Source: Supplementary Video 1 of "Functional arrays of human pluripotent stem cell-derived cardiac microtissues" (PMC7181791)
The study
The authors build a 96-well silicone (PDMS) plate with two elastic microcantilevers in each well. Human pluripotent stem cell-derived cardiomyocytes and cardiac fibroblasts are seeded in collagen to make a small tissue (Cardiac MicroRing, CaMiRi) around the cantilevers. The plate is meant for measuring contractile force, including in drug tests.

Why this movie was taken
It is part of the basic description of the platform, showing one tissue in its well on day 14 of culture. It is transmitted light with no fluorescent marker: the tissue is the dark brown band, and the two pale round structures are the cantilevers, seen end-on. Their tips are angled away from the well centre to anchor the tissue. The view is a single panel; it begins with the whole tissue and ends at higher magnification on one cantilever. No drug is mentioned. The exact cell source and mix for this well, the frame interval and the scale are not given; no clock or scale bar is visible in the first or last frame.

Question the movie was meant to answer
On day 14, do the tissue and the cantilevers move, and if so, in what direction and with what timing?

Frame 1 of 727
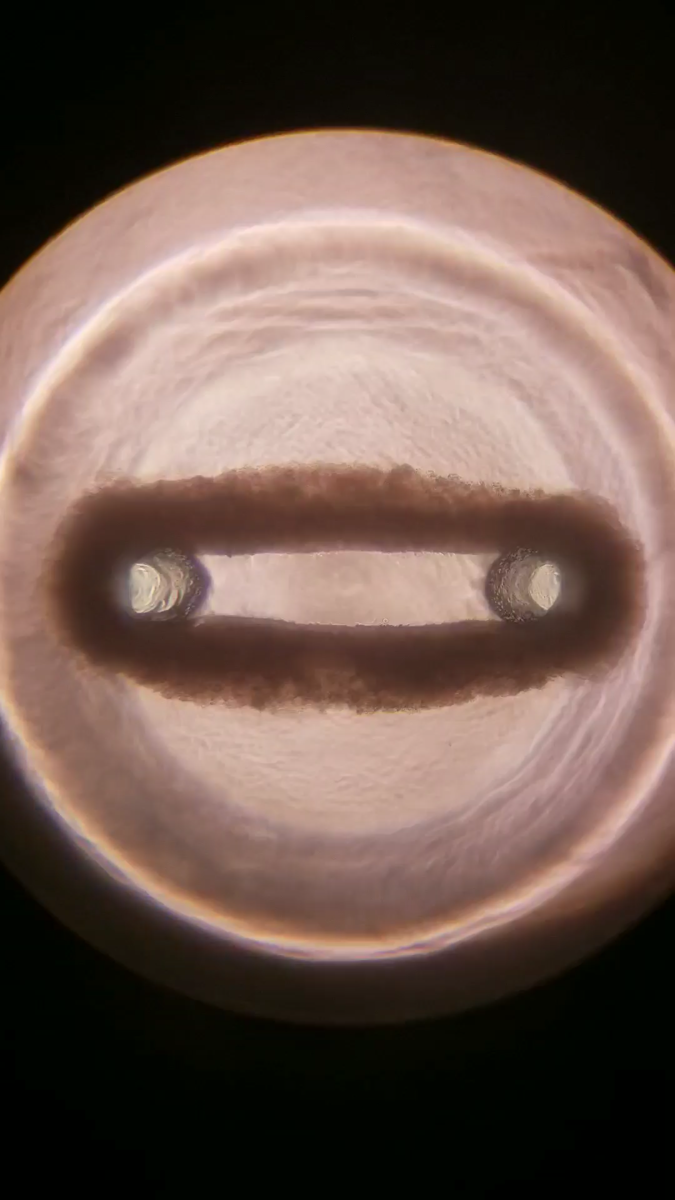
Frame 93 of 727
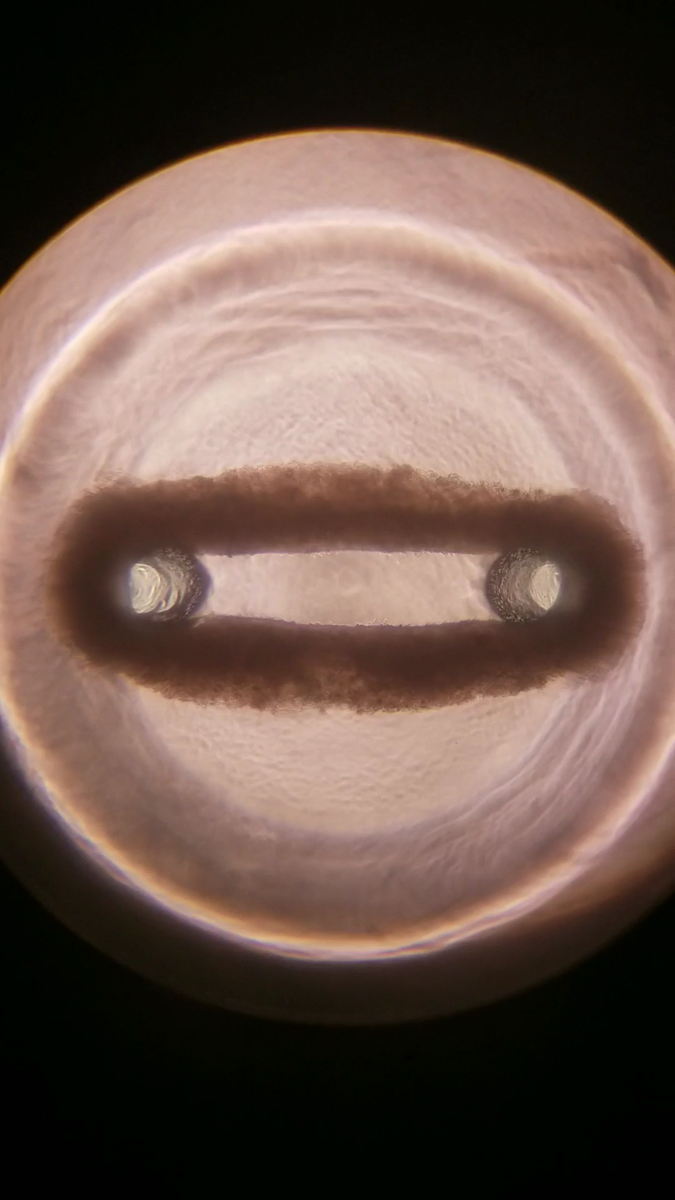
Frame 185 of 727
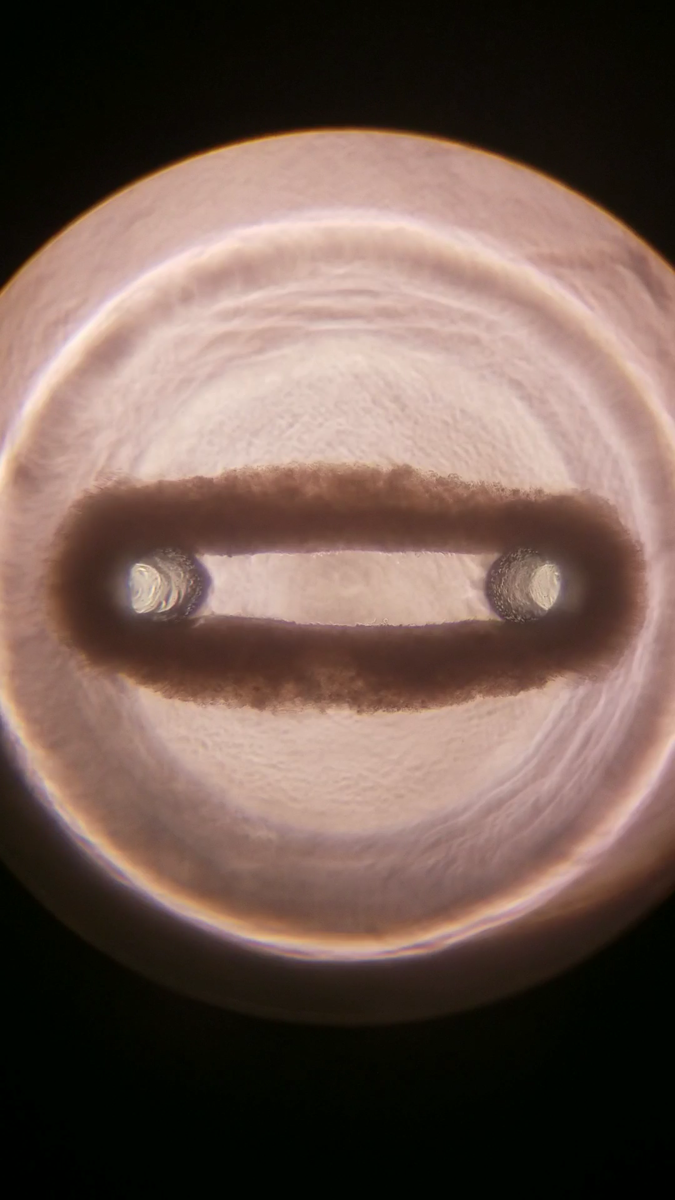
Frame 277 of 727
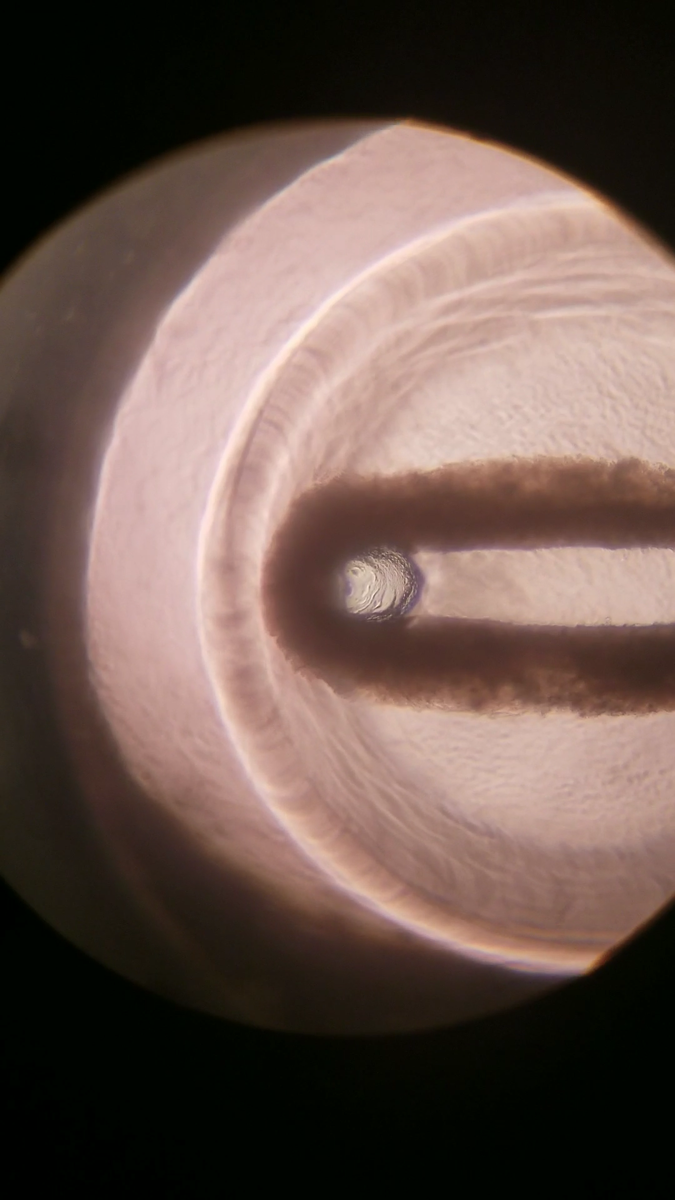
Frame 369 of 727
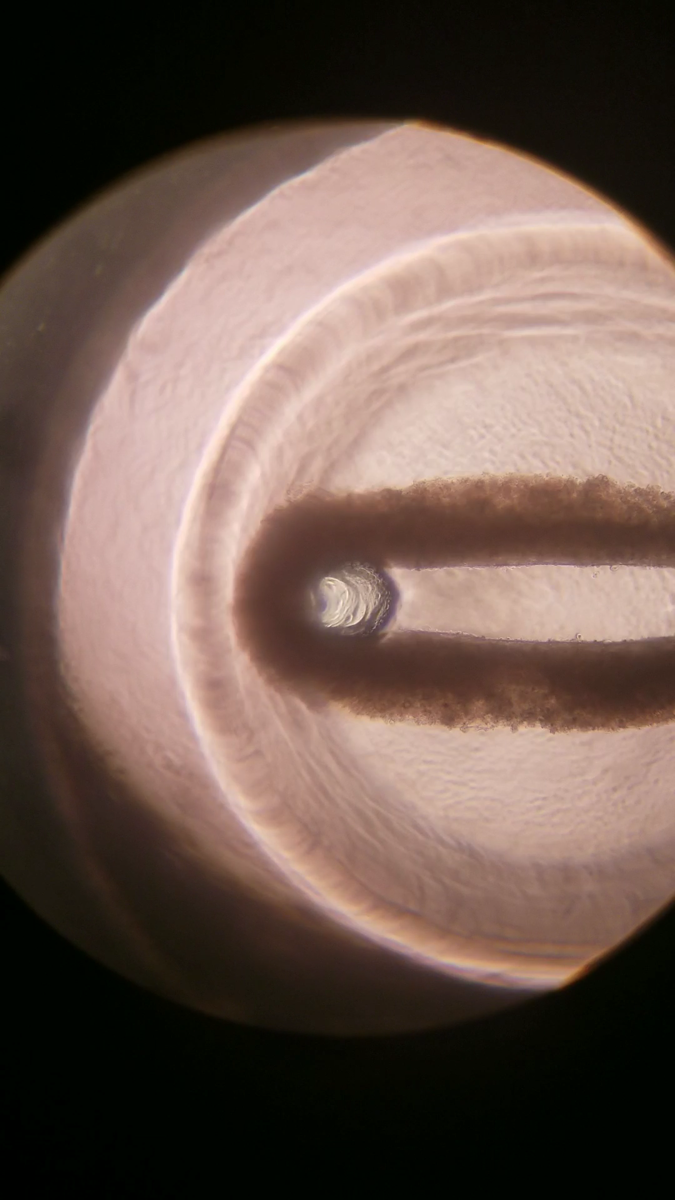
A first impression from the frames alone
Beat intervals fall into two groups, with the shorter one held at the end of the movie. Seen: onsets are 98, 96 and 76 frames apart, later 74, 72 and 74, with no beat between. The late short intervals persist after the view and focus have settled (about 565-727), so handling at each beat does not explain them. Established: warming, light, stretch and pacemaker-site competition can all change the rate of stem cell-derived cardiac muscle. Inference: the ring may switch between two pacemaker states or sites, or the stronger local illumination at high magnification may have warmed it. A camera frame-rate change is unlikely but not excluded, because the beat's duration in frames stays about the same. The 194-frame gap across the optics change is weak evidence: footage may have been cut, or exposure times may have changed in the dark.

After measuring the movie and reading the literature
Lab-grown heart ring beats at two different intervals
In one 14-day-old lab-grown heart-muscle ring, six measurable gaps between beats were either about 97 video frames (two gaps) or about 74 (four gaps), while the measured beats kept the same length, so the beating itself probably changed, but one short, hand-operated recording cannot show why.

What cannot be tested comes first: there is one movie of one ring, with no timestamps, no temperature record and no view of where each beat starts.

The ring beats eight times. Tracking the cantilever rim, and the post against the well wall while the stage moved, gives half-rise frames of about 17.6, 115.4, 212, 286, 481.5, 556, 628 and 702. Six intervals are clean: two long (97.9, 96.6) and four short (74.1, 74.7, 72.0, 73.8). The first reader's numbers hold to within the two-frame sampling.

One part needs correcting. The shorter interval was not entered once and kept. After the beat at 286 no beat is seen from 303 to 381, so the next interval lasts at least 95 frames. One or more beats may hide in the blind stretch at 383-421. Only the last three intervals are short in a row.

A slower camera does not explain this well. Beats are as long in frames late as early, and in 8 of 8 early-late comparisons the shapes match at a time scale of 0.96-1.10, not the 0.757 needed. Five of eight beats could be measured well. Frames lost only during rests would escape this test, but would have to recur in four intervals.

The suggested light effect is weak. A new objective in transmitted light does not itself put more light on the tissue (established), and the first short interval precedes it. Handling is mixed: two of four short intervals overlap it, but a stage bump falls within a long interval, the interval of at least 95 frames starts during stage movement, and the last two short ones pass with the wall steady to 0.05 px for most of their length.

The likeliest cause is familiar: unpaced cardiac cultures change rate when the leading site shifts. The nearest paper opened, on mouse cultures, reports abrupt changes of origin, spontaneous rate excursions and brief speeding on stretch or release (PMC9541716). That this happened here is inference. The spread (CV 0.15) exceeds the 0.02-0.03 reported for human clusters at 37 C (PMC6773847), but six intervals are few.

All gaps lie near multiples of 24.4 frames, which would suit a blocked faster source. The fit is weak (p = 0.04 with the unreliable gap, 0.2 without), and no twitch appears at the predicted times in three usable rests, where a 0.25 px shift would have been found.

The six main figures and readable text show no interval switching; Fig. 2B shows even beats. Supplementary pictures could not be opened. The observation is real apart from the correction, its cause is open, and its novelty is low.

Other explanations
1. Handling alone (vibration, fluid motion, stretch), about 17%. For: 2 of 4 short intervals overlap handling (stage move in 212-286; refocusing in 481-556). Against: a small stage bump at about 193-205 falls inside a long interval (96.6); the interval of at least 95 frames begins during stage movement to about 321; the last 2 short intervals are steady or nearly so, with wall movement at most 0.05 px over 567-625 and 641-699. Published stretch effects fade within a few seconds. A lingering effect is not excluded.
2. Hidden faster pacemaker with 4:1 then 3:1 exit block, about 3%. For: 7 of 7 gaps, including 195, lie near multiples of 24.4 frames. Against: p = 0.04 with the unreliable gap and 0.2 without; no post twitch at the predicted times in 3 usable rests (shifts at most 0.022 px, where an inserted 0.25 px shift is recovered at 4.5-9 SD; beats are about 11 and 24 px). The fourth rest was too noisy. A blocked focus need not move the post, so this lowers but does not exclude it.
3. Frame-rate change or lost frames, about 4%. Against: beat shape scale 0.96-1.10, not 0.757; first short interval precedes the objective change at nearly steady brightness; compression spikes keep a 30-frame cadence, though that is not a clock. Not excluded: no timestamps, and lost frames during rests would leave beat widths unchanged, but about 24 would have to vanish in each of 4 intervals.
4. Warming by stronger light at high magnification, about 3%. In transmitted light a new objective does not itself raise light on the sample (established), and the first short interval precedes it. A raised lamp would be hidden by auto-exposure.
5. Other slow temperature drift, about 5%. Cooling predicts slowing; drift predicts gradual change.
6. Chance grouping of 6 intervals, about 3%.

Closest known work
Nearest: PMC9541716 (opened, passages): murine cardiomyocyte cultures on stretchable electrodes. Same: abrupt shifts of origin, intervals tied to them, spontaneous rate excursions, transient rate rise on stretch and release. Differs: mouse layers, electrical mapping, controlled stretch. Left as new: only that one human ring showed two sets of intervals with unchanged beat length.
PMC6773847 (opened, passages): beat rate variability of hESC and hiPSC beating clusters, mean CV 0.020 and 0.030 at 37 C. Differs: clusters, controlled temperature, smaller spread.
PMC6403385 (opened, passages): scaling of intervals in hiPSC-CM aggregates over 30 min. Differs: no two-interval switching in passages read.
PMC8178324 (opened, passages): interval distributions of hES and mouse clusters from video. Differs: no stepwise switch in passages read.
Not opened: PMC13002374, PMC4160570 (irregular beating under perturbation or drug).

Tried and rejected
Frame-rate change as main cause: disfavoured by beat widths and shape scaling in 8 of 8 pairings. Missed beats: none at 303-381 or 421-479; the same trackers do register the beats at 286 and 481. Hidden twitches at 24.4-frame steps: none in 3 of 4 rests, with inserted shifts as positive control; the fourth rest (115-212) failed its control because of the stage bump. The earlier whole-image test was dominated by exposure steps and keyframes. Repeated frames: only near-identical pairs at the first frame and in the dark at 387; single repeats would be missed at every second frame. Left-right timing: below time resolution. Phase correlation of the post locked onto fringes when defocused, so rim tracking was used.

